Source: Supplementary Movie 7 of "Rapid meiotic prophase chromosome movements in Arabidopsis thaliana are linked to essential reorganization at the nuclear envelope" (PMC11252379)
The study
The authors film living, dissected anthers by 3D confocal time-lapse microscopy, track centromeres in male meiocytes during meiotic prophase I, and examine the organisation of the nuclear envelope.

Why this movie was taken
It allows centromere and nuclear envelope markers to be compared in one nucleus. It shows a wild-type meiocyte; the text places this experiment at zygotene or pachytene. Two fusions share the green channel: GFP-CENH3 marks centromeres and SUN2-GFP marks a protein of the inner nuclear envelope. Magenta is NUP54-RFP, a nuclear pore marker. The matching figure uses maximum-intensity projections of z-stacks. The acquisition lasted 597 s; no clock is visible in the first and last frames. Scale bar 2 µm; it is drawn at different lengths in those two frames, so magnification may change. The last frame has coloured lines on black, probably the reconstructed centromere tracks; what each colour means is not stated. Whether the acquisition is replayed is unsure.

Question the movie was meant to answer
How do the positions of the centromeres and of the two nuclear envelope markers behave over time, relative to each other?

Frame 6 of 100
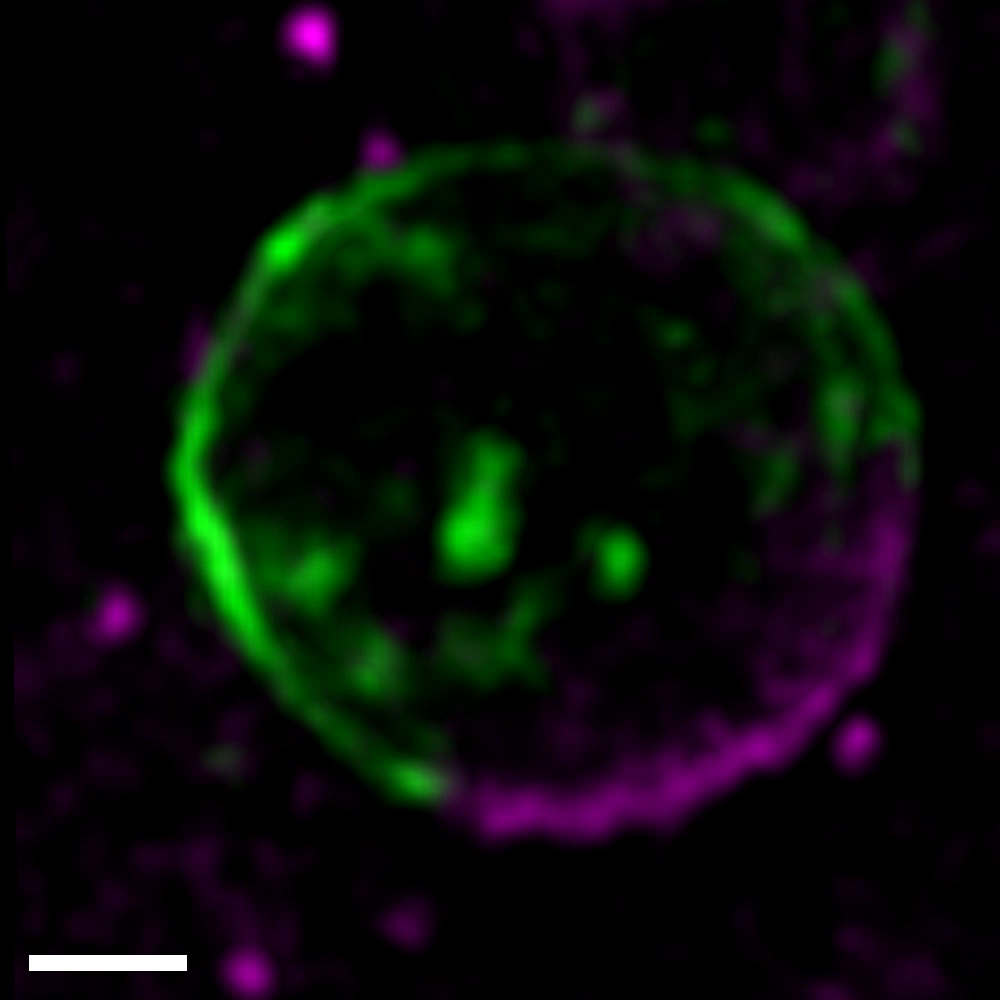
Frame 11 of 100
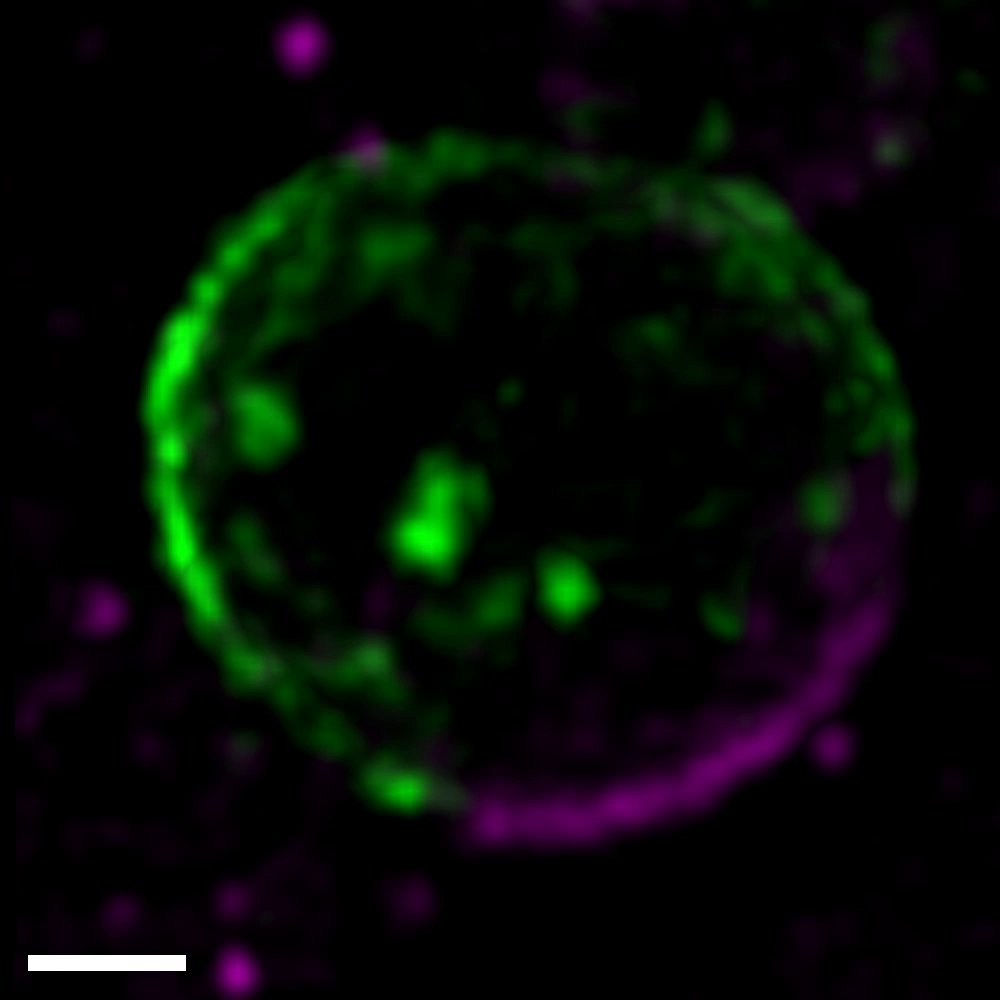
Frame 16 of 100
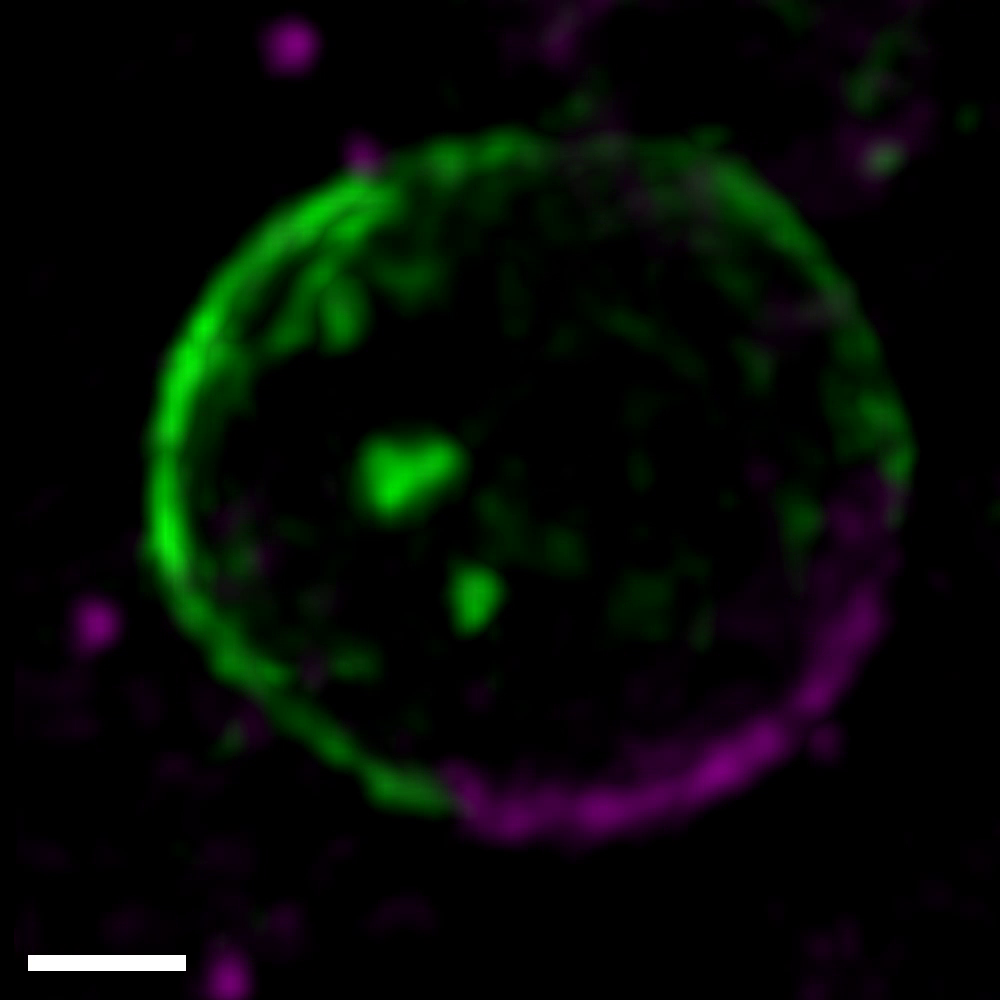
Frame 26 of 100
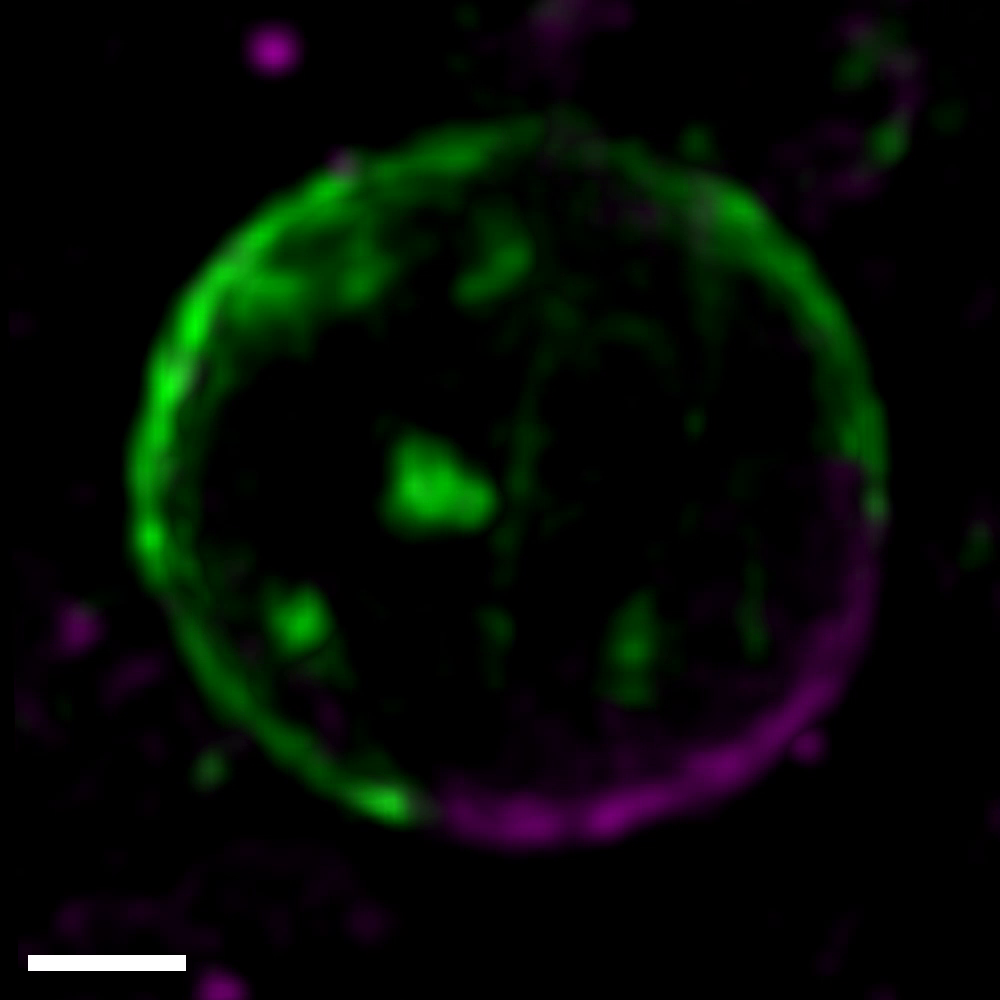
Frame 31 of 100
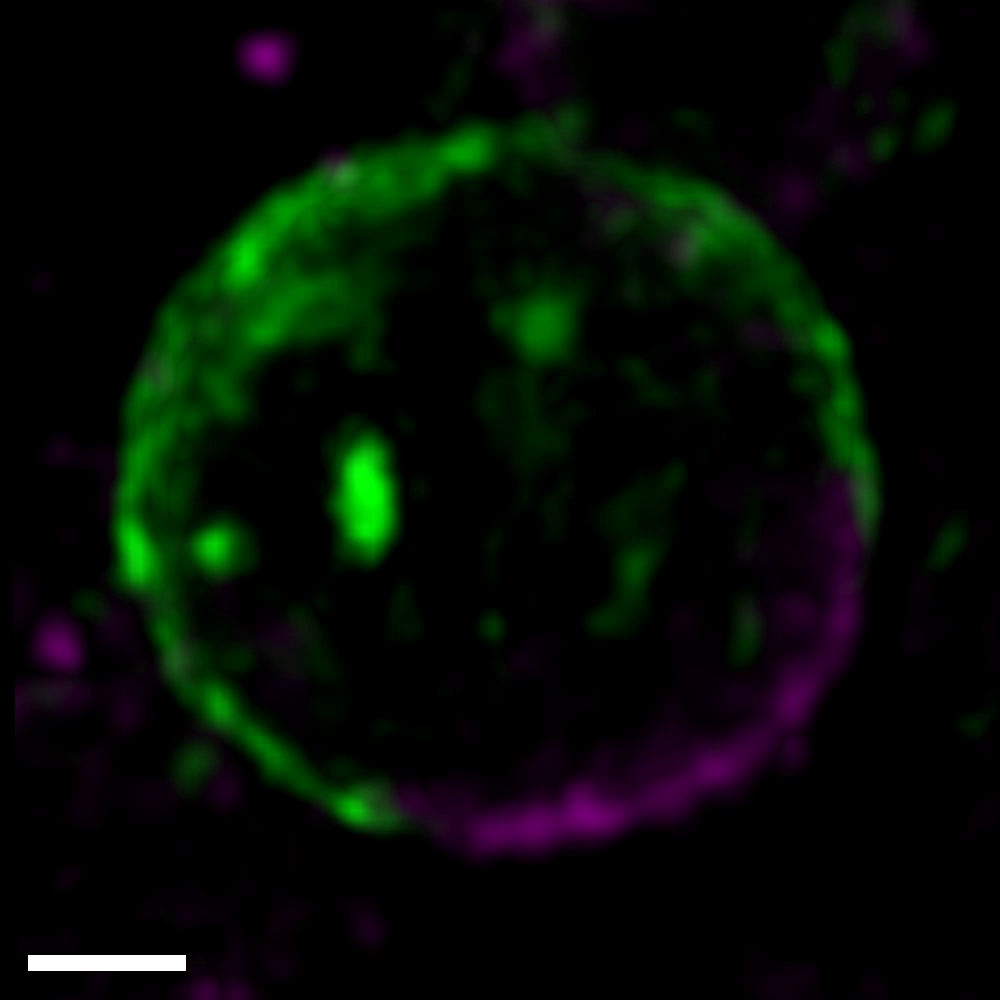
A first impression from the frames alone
The lobed centromere signal spins in place, possibly by more than half a turn. The long axis is upright at frame 6, oblique at 16, near horizontal at 20, tilted the other way at 29, upright at 31 and oblique again by 44. Read as continuous clockwise turning, this is well over 180 degrees and comparable to the orbit of the outer centromeres, while the signal itself travels little. It could lie near the axis of a collective rotation, or the two centromeres could be twisted around each other. Caution: the brighter lobe is the lower or left one both early and late, so tumbling in depth, an exchange of brightness, or turning and returning are all possible. The three-cornered shape at frames 23-26 is where identity is lost.

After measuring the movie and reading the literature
Centromere clump turns clockwise inside a still nucleus
In one plant cell in meiosis, the long axis of a bright lobed centromere clump turned steadily clockwise in projection by about 216-243 degrees in 9.4 minutes while the nuclear envelope did not turn, but which end was which was lost halfway, so a true spin is not shown.

What could not be tested comes first. A true spin needs 3D lobe tracking, a separately marked centromere and a second nucleus with envelope markers; the supplied projections allow none. Movie 2 gave no preferred direction (net p 0.18), and Movies 4 and 5 are too coarse. Everything below is one clump in one nucleus.

The first reader saw a bright lobed centromere signal turning in place. The pixels bear out the axis. Of 48 image frames 19 are distinct time points, 31.4 s apart. The axis runs clockwise from 86 to -157 degrees, net -243, in 16 of 18 steps, none above 49 degrees. Registration, a second method, gives -216. The envelope rim turns 0 degrees in both colours.

A rigid two-ended body did not visibly make that turn. Between frames 30 and 35 the ends become equally bright, and the short turn and its end-for-end alternative fit equally (0.952 against 0.949). Afterwards the dim end lies opposite to where rigid turning would have put it. The clump tumbled in depth, exchanged brightness or rearranged at least once; three corners at frames 23-28 suggest more than two components.

Is it near the axis of a collective rotation? Partly supported. Among the authors' own tracks, 3 of 6 with enough points turn clockwise about the nuclear centre and 3 of 6 do not. The three that turn are the bright ones; the others are dim in a channel shared with SUN2, a limit the authors concede. About the clump, red and pink orbit by 185 and 215 degrees. The bright triangle turns -203 degrees, clockwise in 17 of 18 steps, though persistent motion makes such p-values optimistic. Rotation explains a median 68% of its motion, the lobe and triangle turns correlate only 0.32 step by step, and blue and pink velocities are uncorrelated. Masked interior texture shows no turn, an uninformative null. Pink crosses a SUN2-rich patch. Centromeres twisting about each other has no specific support.

These centromeres move far less in 31 s than those plotted for zygotene or pachytene, so the nucleus may be atypical.

Fig. 5b shows the stills and tracks, but the passages read describe neither the turning nor the shared sense; the paper excludes nuclear rotation and argues for largely independent centromeres. Its envelope result stands. A partial swirl inside a still envelope is compatible with it, and with the bulk chromatin rotation reviewed for maize. Cause and mechanism are untested.

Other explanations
(a) Clump rearrangement or depth tumbling that mimics turning, about 35%. For: polarity swap and equal 30->33 fits, three corners at 23-28, 1.04 um z steps. Against: smooth one-way progress on both sides of the swap, -123 deg from frame 3 to 30 and -71 deg from 33 to 48. 
(b) Independent motions that share a sense by chance, about 15%. For: one nucleus, three spots, persistent motion makes sign-flip p optimistic, weak step correlations, and the paper's near-zero speed correlations. Against: same-direction turns of 185-243 deg about the clump. 
(c) Two centromeres twisting around each other in place, about 5%. For: two lobes. Against: does not predict the same-sense orbits of red and pink; lobes are not identifiable in one colour. Untested. 
(d) Whole-nucleus or stage rotation in the viewed plane: excluded, rim turn 0 deg. 
(e) Repeated frames, drift or scaling: excluded as the cause of the axis turn; repeats dropped, the scale-bar glitch is confined to the opening, angles do not depend on drift.

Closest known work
Nearest opened: PMC7438012, a plant review that summarises maize live imaging (Sheehan & Pawlowski 2009) as dynamic rotations of bulk chromatin plus short-segment movements and envelope deformation. Same: plant meiotic prophase, chromatin rotation. Left as new: Arabidopsis, envelope markers seen not to turn in the same nucleus, and a lobed centromere clump whose axis turns one way; n = 1. 
PMC2791616 (the maize primary paper): tried, not in the open collection, so its overlap is unchecked. 
PMC6096571 (opened; mouse): cumulative rotation angles, nuclear rotation and separate movement of synaptonemal complexes inside; says maize rotations are mostly back-and-forth, some one-way. Differs in species and in that the nucleus rotates. 
PMC9140367 (opened; review): nuclear or chromosome rotations in mouse, zebrafish, Drosophila. 
PMC4263375 (abstract only): mouse telomere movement and nuclear rotation. 
PMC11252379 (source, opened): same data; concludes no nuclear rotation and largely independent centromeres.

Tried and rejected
Rotation of interior texture about the nuclear centre: no turn (steps within 6 deg), but bright spots were masked, SUN2 above and below probably dominates, and no known-positive was run for this measure, so it neither supports nor excludes a swirl. Cluster axis in Movie 2: clusters merge and split, areas jump from about 330 to 5000 px, axis meaningless; the configuration method recovered an imposed 24 deg turn but real step matches were poor. Faint tracks as orbiters: they do not orbit, and their signal is often 20-80 of 255. Step-level coupling of lobe axis and orbit about the clump: r 0.22 (pink) and 0.30 (red). Speed: MSD at 31 s is 0.09-0.55 um2 in projection, far below the several um2 plotted for zygotene and pachytene at a similar lag (Fig. 3a; that is 3D), so this nucleus may not represent typical rapid movements.

